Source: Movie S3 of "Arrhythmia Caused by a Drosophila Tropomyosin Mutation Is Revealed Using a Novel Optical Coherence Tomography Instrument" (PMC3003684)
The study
The authors built an optical coherence tomography (OCT) instrument to record heart activity in intact, living third-instar Drosophila larvae. They compare control larvae (w1118) with larvae homozygous for TM2 3, a null mutation in the muscle Tropomyosin II gene already known to affect the adult heart.

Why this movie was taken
It is an example of heart activity in one Tropomyosin mutant larva, immobilised ventral side down on double-sided sticky tape. It is a single grey-scale panel with no stain or fluorescent marker; brightness reports light scattered back by tissue. The view is en-face (one plane along the length of the animal, at constant depth), chosen at the depth where the heart is widest. Posterior is to the right. The heart is a tube, its chamber lying between two walls. The movie speed is given as 5 frames per second; the instrument acquires up to 5 frames per second, only slightly above the mean larval heart rate, so parts of each beat are missed. No clock or scale bar is printed.

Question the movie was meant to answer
How do the heart walls move over time in this mutant larva, and what is the rhythm of that movement?

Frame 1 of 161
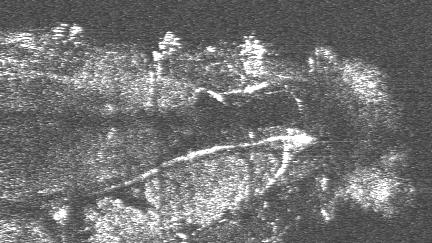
The larval heart is the wide posterior chamber of the dorsal vessel, a muscular tube that draws hemolymph in through valved ostia and drives it forward through the narrower aorta. Its beat is myogenic: cardiomyocytes in the thin wall shorten together to narrow the lumen, then relax while suspensory alary muscles and elastic attachments help reopen it. Tropomyosin lies along the actin filaments and, with troponin, lets calcium control myosin binding. Losing muscle Tropomyosin II could therefore weaken contraction, impair relaxation or disturb rhythm, and wall movement in this intact mutant should show which.

Here the chamber appears open, probably relaxed or only partly contracted: its hemolymph scatters little light, leaving a dark lumen toward the posterior end, bounded on one side by a thin reflective edge that curves around as if closing the tube behind. The opposite wall is harder to identify. The strong, branching strand beside the lumen is probably an air-filled tracheal trunk, so it should not be assumed to be heart muscle, although the beating heart may tug on it. The grainy tissue alongside is probably fat body. One frame cannot establish the phase of the beat, whether this width is maximal, or any rhythm.

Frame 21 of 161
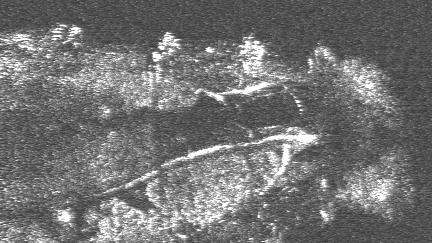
The heart is beating steadily, and the movement belongs to its own walls rather than to the body. About every half second over these roughly four seconds, thin lines come away from the bright strands on either side and lie closer together across the dark lumen, as expected if circumferential myofibrils in the cardiomyocytes shorten and squeeze hemolymph out. About eight squeezes are caught, most lasting only one frame, and the fullest leave the lumen at a little over half its open width. Each time the chamber is wide again in the next frame or two, as it is now. The trachea and fat body barely shift, which argues against a larval body movement.

This resolves the opposite wall: it is the thin line just inside the tracheal trunk. The brightest edge on the other side is probably the partner trachea rather than the moving wall. The cardiomyocytes evidently contract and relax repeatedly without Tropomyosin II. The spacing looks even, near two squeezes per second, but three per second would look the same at this sampling.

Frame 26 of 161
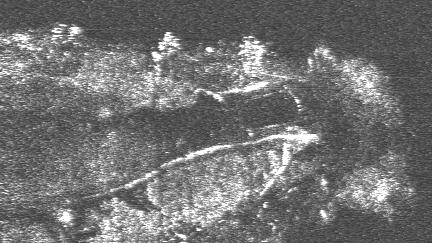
The heart keeps its earlier pace, with two more narrowings in about one second, so Tropomyosin II loss has not stopped its cardiomyocytes from contracting or relaxing. First the wall beside the tracheal trunk moves inward over two frames. The chamber is wide again in the next frame, then both thin walls stand close together across the lumen, and by the current frame they have parted. The wall's recoil and attachments probably reopen the tube for refilling.

The dark channel farther forward broadens or darkens as the posterior chamber is squeezed, rather than thinning with it. This fits hemolymph being pushed forward into the next part of the tube. The bright strand on the opposite side stays put while a thin line leaves it, supporting the earlier suspicion that it is not the moving wall.

Reopening within about a fifth of a second argues against a consistently slow relaxation. The lumen stays open at the narrowest point sampled, but true peak contraction may fall between frames. About ten squeezes have now come at similar spacing, so the rhythm looks fairly regular so far.

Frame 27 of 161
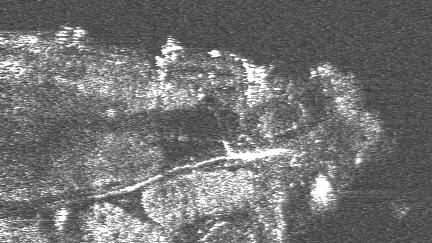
The larva itself has probably moved, most likely by contracting body-wall muscles in its tail segments, so this abrupt change should not be read as a heartbeat. Within about a fifth of a second the outline of the tail draws in, the tracheal trunk's posterior end shifts forward, and its side branch and the bright strand across the lumen drop out of view. A cardiac squeeze would bring the walls together without rearranging all these neighbours. Tissue farther forward shifts much less, so the movement seems local to the posterior end, and tape holding the ventral cuticle would not fully prevent it.

Grainy tissue now fills much of the former chamber, though a faint curved edge remains at its closed end. The tail has probably tilted or shifted in depth, so the plane now grazes the wall or tissue beside it. A simultaneous heartbeat cannot be excluded, but width and rhythm cannot be judged here. The body musculature can evidently still act in this mutant.

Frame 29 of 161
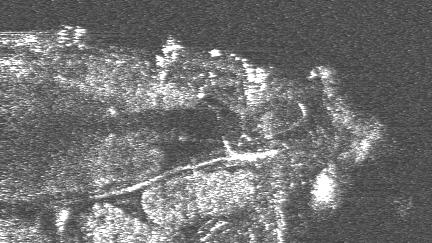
The tail stays drawn in and tightens a little further, so its body-wall muscles are probably holding or slowly adding to their contraction rather than relaxing after a twitch. Over about 0.4 s the tail outline flattens, and the visible tip of the tracheal trunk shortens forward slightly, either pulled or tilted out of the plane. In freely crawling larvae, forward waves start with tail contraction, but here the more anterior tissue barely moves, so no travelling wave is evident.

The curved edge at the closed end sharpens without moving inward, and a fainter line continues from it toward the trachea. A smooth surface turning more squarely to the beam would do this, so it probably reflects a change of tilt or depth rather than a heartbeat. Grainy tissue still lies inside the curve, while the dark channel just ahead stays open with nearly constant width. No clear cardiac narrowing is captured, but this brief, sparse sample cannot distinguish a pause from a missed beat.

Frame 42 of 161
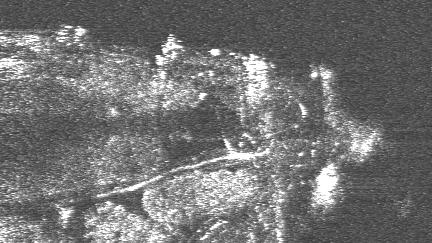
The tail stays in its drawn-in posture for the whole 2.6 s, far longer than a heartbeat, so its body-wall muscles are probably holding a sustained contraction, unless the tape has trapped the tail in its new position. The tracheal trunk's visible tip creeps slightly farther forward while the tissue ahead stays nearly still. There is still no sign of a travelling crawling wave.

The heart has probably stopped beating. The dark channel ahead, which flickered in width and darkness with the earlier beats, is now almost steady from frame to frame, although this tissue was shifted much less than the tail. At the earlier pace about five squeezes should have fallen in this time. The bright arc at the closed end stays fixed, probably an anchored part of the wall or its attachment. The faint line from it toward the trachea fades and returns several times but always in the same place, so weak signal or slight tilt explains it better than a wall moving in and out. The tilted plane still hides most of the chamber, so shallow beats cannot be excluded.

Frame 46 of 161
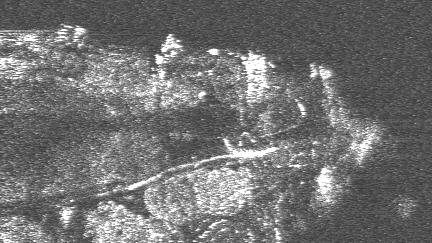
The tail's sustained contraction is probably beginning to ease. Over these 0.8 s the visible tip of the tracheal trunk extends steadily backward, reversing its earlier forward creep, while the tissue ahead stays nearly still. The tail outline hardly changes, so body-wall muscles may be letting the posterior organs settle back or tilt into the plane, rather than releasing the tail in one step. This weakens the idea that the tape simply trapped the tail.

The thin line from the closed end of the heart toward the trachea nearly vanishes midway, then returns, and is now sharp and continuous with the bright arc. This supports its being part of the chamber wall. It comes back in almost the same place and is never caught farther in, so the slow tilt explains its brightening better than a beat does. The dark channel ahead also stays steady and open, without the flicker it showed with each earlier beat, so the heart is probably still paused.

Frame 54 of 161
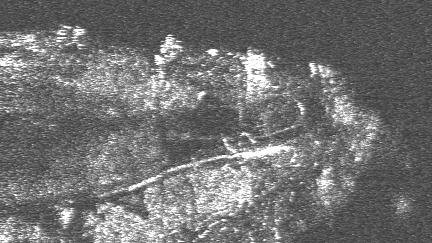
The tail's body-wall muscles are probably continuing to relax, letting the posterior organs settle back gradually. Over about 1.6 s the tracheal trunk's visible tip extends farther backward, with a short side spur appearing beside it, and the blunt tail outline becomes smoother and rounder. Tissue farther forward hardly moves, so the release remains local. This continues the easing noted earlier and makes a tail permanently trapped by the tape still less likely.

The heart's closed end now shows more of its wall. The line on the tracheal side persists throughout with little displacement, and by the current frame a faint line also curves forward from the bright arc on the other side. The grainy tissue inside looks more diffuse, so the imaging plane is probably returning toward the lumen as the tail relaxes. The walls stay apart and the channel ahead stays open without beat-like flicker. No contraction has been resolved for nearly 6 s, about ten or more beats at the earlier pace, so a pause is likelier than beats missed between samples, though very shallow ones could be hidden.

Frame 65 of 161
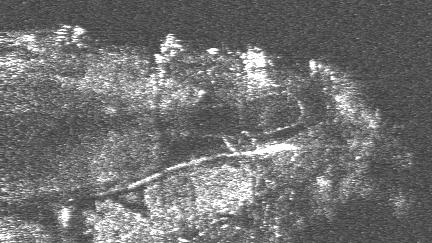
The heart is probably pausing with its chamber open while the tail muscles go on relaxing around it. Over about 2.2 s the wall on the tracheal side stays as a steady line joined to the closed end, and the opposite wall, faint and intermittent, curves forward without coming inward. Earlier the heart squeezed at least twice a second, so four or more squeezes at that pace should have fallen in this time. None is seen, and none has been since the tail drew in, about 8 s without a resolved beat. Shallow beats, or a plane that only grazes the wall, could still hide some activity.

The tail's release is slow and far from complete: the tracheal tip creeps farther back, but the trunk has regained only a small part of its sideways shift. A dark gap, probably hemolymph, becomes clearer between heart wall and trachea.

A resting wall held apart points to a stop in relaxation rather than sustained contraction. Whether Tropomyosin II loss, the body movement that came with it or ordinary larval pausing causes it cannot be told from this animal alone.

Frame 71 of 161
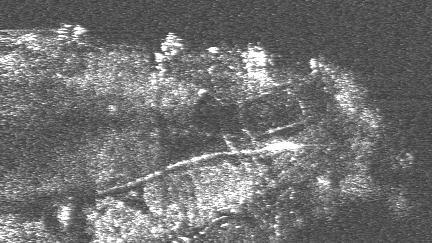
The heart remains paused and open, so its cardiomyocytes are probably relaxed while the alary muscles and elastic attachments hold the walls apart. For another 1.2 s the wall beside the trachea keeps its distance from the trunk. The opposite wall, faint and broken at first, becomes a nearly continuous line by the current frame. It may lie slightly farther out toward the closed end, but the walls never approach each other. No squeeze has been resolved for about 9 s, against roughly half a second between the earlier ones.

The interior also loses much of its grain and looks more like fluid, which fits the imaging plane returning to the hemolymph-filled lumen as the tail settles. The tracheal trunk is still moving back toward its first position, so the release continues. With both walls now in view, a missed strong beat is less likely and a true diastolic pause more so, though its cause remains open. Steady beating that gives way to so long a quiet spell shows that this heart's activity is uneven.

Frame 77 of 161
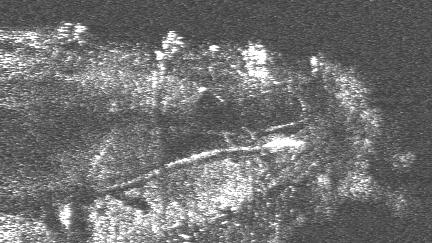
The heart stays in its open pause, now over 10 s since the last resolved squeeze, so its cardiomyocytes are probably still relaxed with no effective beat being triggered. For these 1.2 s the wall beside the trachea moves only with the trunk, and the opposite wall stays far from it even though it fades to fragments by the current frame. The two short strands between the tracheal trunk and the heart keep nearly the same length and angle. They may be fine tracheal branches or the accessory muscles known to tie the larval heart to the tracheae [PMC7189670], and a strong squeeze would be expected to tug on them.

The lumen is now more evenly dark, continuous with the channel ahead, and a short piece of what may be the opposite wall sharpens farther forward. The trunk continues to drift back and fat-body texture changes slowly, so the tissue is still settling through the plane. This lengthens the diastolic pause, but Tropomyosin II loss cannot yet be separated from a pause linked to the earlier body movement.

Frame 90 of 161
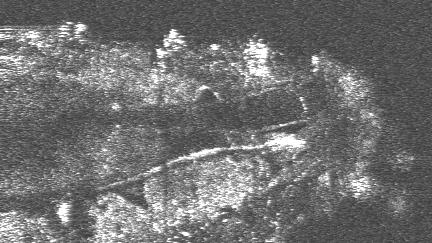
The heart still rests open, so its cardiomyocytes are probably relaxed while attachments and elastic recoil hold the chamber in shape. Over these 2.6 s the wall beside the trachea keeps its position. The opposite wall, fragmentary before, returns about halfway through as a line running forward from near the closed end, and stays about as far away as its earlier fragments. The bright closed end sharpens too, so the chamber is now outlined on three sides around a dark, hemolymph-filled lumen that continues into the channel ahead.

This clearer outline probably reflects slow settling through the imaging plane rather than wall movement: the fine strands between heart and trachea fade without being visibly pulled, and the gap between fat-body lobes gains a crisper edge while the trachea hardly moves.

No squeeze has been resolved for about 13 s, though a brief beat between samples could be missed. The pause outlasts most of the tail's slow return, which makes movement still in progress a less likely cause, but does not implicate Tropomyosin II loss by itself.

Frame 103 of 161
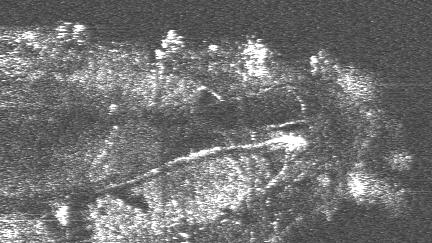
The heart stays open and probably relaxed through these 2.6 s, now nearly 16 s after its last resolved squeeze. The wall beside the trachea and the opposite wall keep their separation, and the closed end stays in place, so no effective squeeze is resolved, although a brief beat between samples could be missed.

The new event comes from outside the heart. Within the last 0.4 s, a tracheal side branch reappears beside the posterior end of the trunk, much as it looked before the tail drew in, and a grainy streak emerges in tissue farther forward. Such a quick change in several organs suggests a small body-wall movement or shift in depth, perhaps the tail regaining its earlier posture at the end of its slow release. The opposite wall now curves almost continuously into the closed end, so the plane cuts the chamber more fully. Whether beating resumes with this posture would help show whether the pause is tied to body movement.

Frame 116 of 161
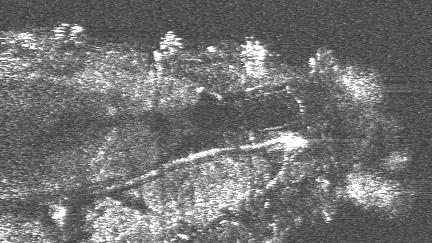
The heart does not restart after the small body movement. Its cardiomyocytes are probably still relaxed, with no resolved squeeze for about 18 s. Through these 2.6 s the walls keep their separation around a dark, hemolymph-filled lumen and the closed end stays in place. The wall beside the trachea fades and sharpens by turns with only slight, unpaired shifts, and the opposite wall brightens near the closed end without moving inward; small changes of tilt or signal explain this better than a squeeze, although a brief beat between samples could be missed.

The tracheal side branch stays in view and the tail outline is steady, so the new posture is being held. Regaining it has therefore not been enough to trigger beating, which weakens a simple link between tail posture and arrest. A longer-lasting effect of the earlier movement remains possible, as does a fault in pacing or excitation; the quiet walls cannot separate these from an effect of losing Tropomyosin II.

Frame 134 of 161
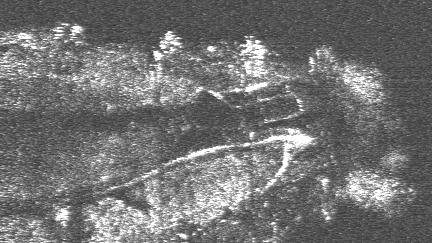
The heart has restarted: its cardiomyocytes are again shortening around the tube, ending an apparent diastolic pause of about 20 s. The chamber stays wide for more than the first second and a half. Then, in a single frame, both thin walls appear well inside their resting places, separated by a little over half the open width, as in the squeezes before the pause. The chamber is wide again in the next frame and stays so for most of a second. Three more narrowings follow about 0.4 s apart, two of them caught partway, with the wall beside the trachea moving more visibly, and the last in the current frame. The closed end stays anchored while dark gaps, probably hemolymph, open between each wall and the bright strands outside it, so the squeeze is radial.

The trachea, its side branch and the fat body hardly move, so no new body movement visibly triggers the restart. Renewed intrinsic pacemaker drive is likely, though a delayed effect of the tail's return over 4 s earlier remains possible. A strong first beat after so long a rest suggests that the pause was a failure of initiation more than of contractile force. Activity in this mutant larva is clearly intermittent, but a control is needed to blame Tropomyosin II loss.

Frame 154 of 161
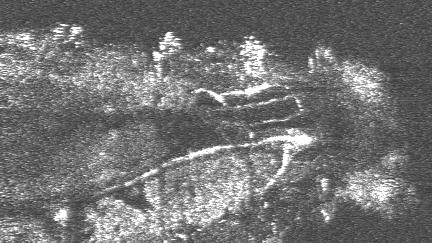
The heart keeps beating after its restart, with cardiomyocytes shortening and relaxing at a steady pace, so the earlier squeezes were not a brief escape from the pause. Over these 4 s the chamber is narrowed in every second frame and wide in every frame between: ten fresh contractions, one about every 0.4 s, ending with the current frame. That is about 2.5 beats per second, unless beats faster than the sampling are being skipped, and no beat is dropped.

In most squeezes the walls stop at about the same separation as in the first beat of the restart and before the pause, a little over half the open width, so sampled contraction strength shows no lasting fading. A clear lumen remains, but true peak closure may have been missed. The closed end stays anchored. Trachea and fat body hardly move, which again points to the heart's own myogenic drive.

Activity in this mutant thus comes in bouts separated by a long diastolic pause. Within this bout the pacing looks regular, so the irregularity lies in whether beating happens at all more than in its beat-to-beat timing.

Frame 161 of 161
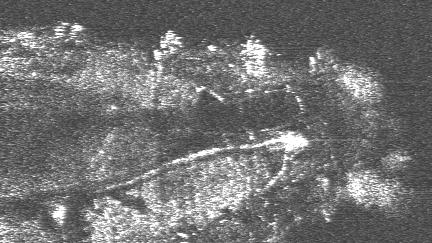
The heart contracts three times more, each 0.4 s after the last, and is wide again 0.2 s after every squeeze, so both cardiomyocyte shortening and relaxation are still working. The walls again stop at a little over half the open width. The even spacing continues the pace set since the restart.

In the last 0.2 s the body-wall muscles of the tail probably contract again: the tracheal tip shifts forward slightly, the tail outline changes and much of the strand outside the heart leaves the plane. The chamber is open as this happens, as expected between beats at this pace. A tail movement also coincided with the start of the long pause, so a link between body movement and arrest is still possible, but the movie ends before showing whether beating stops again.

Overall, this mutant heart alternates bouts of strong, evenly spaced and rapidly relaxing beats with a diastolic pause of about 20 s. That points to unreliable initiation of the beat more than failed contraction, though only controls can attribute it to Tropomyosin II loss.

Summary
The larval heart is a myogenic tube. Its cardiomyocytes shorten to squeeze hemolymph from the posterior chamber, and recoil and attachments probably reopen it. In this mutant the heart beats from the start: about ten squeezes are caught in the first 5 s, roughly one every half second, each reopening within a frame or two. At about 5.2 s the tail draws in, probably through body-wall muscle, and partly takes the chamber out of the plane. The beat-by-beat flicker in the channel ahead stops at the same time. The tail is held, then slowly eases.

As the walls return to view they stand apart, and no squeeze is resolved for about 20 s, which suggests a pause in relaxation. The tail regains nearly its first posture at about 20 s into the movie, but the heart stays quiet for over 4 s more. A single strong squeeze comes at about 25 s, another about 1 s later, and then one every 0.4 s until the movie ends at 32 s. In the last 0.2 s the tail probably contracts again.

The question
The movie answers this in large part. When the heart beats, both walls move inward together, leave a lumen a little over half its open width and return quickly, while the closed end stays anchored. The rhythm is intermittent: beating in frames 1–25, no resolved squeeze in frames 26–124, then beating from frame 125. Tilt hides much of the chamber in frames 27–53, but the steady channel ahead suggests that the pause began with the tail movement. Within each bout the beats look evenly spaced, with every second frame narrowed from frame 130 to 160.

Sampling at 5 frames per second leaves the true rate uncertain: the first bout would look the same at two or three beats per second, and the second fits 2.5. True peak narrowing may also be missed. The study's control larva, filmed for about 25 s, shows evenly spaced squeezes without a long pause and narrows by a similar fraction. One animal of each kind cannot attribute the pause to Tropomyosin II loss.

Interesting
First, the pause begins as the tail contracts. Body movement might inhibit the pacemaker through hormones, stretch or nerves, or both might share a cause. The larval heart is described as myogenic and not paced by direct neural connections [PMC4758921], although innervation is reported to appear in the late third instar, and restraint may release modulators into the hemolymph [PMC11699522]. My confidence is low, because this is one pairing, beating returned well after the tail settled, and another mutant larva in the study goes on beating as its body shifts. Many larvae could be imaged while body-wall motor neurons are silenced or activated optogenetically.

Second, the heart rests open, then restarts with a full-strength squeeze and quickly settles to an even pace. This suggests failed initiation or excitation more than weak contraction, although very shallow beats cannot be excluded. My confidence is moderate. Faster imaging with a cardiac calcium reporter would show whether calcium transients stop, and electrical pacing during a pause would test whether the muscle can respond.

Third, reopening within one sampling interval argues against grossly slow relaxation, although thin-filament regulation should be disturbed. Other tropomyosin products might compensate. My confidence is low to moderate. High-speed imaging of relaxation in controls, mutants and rescued larvae, with isoform-specific staining of the heart, would test this.

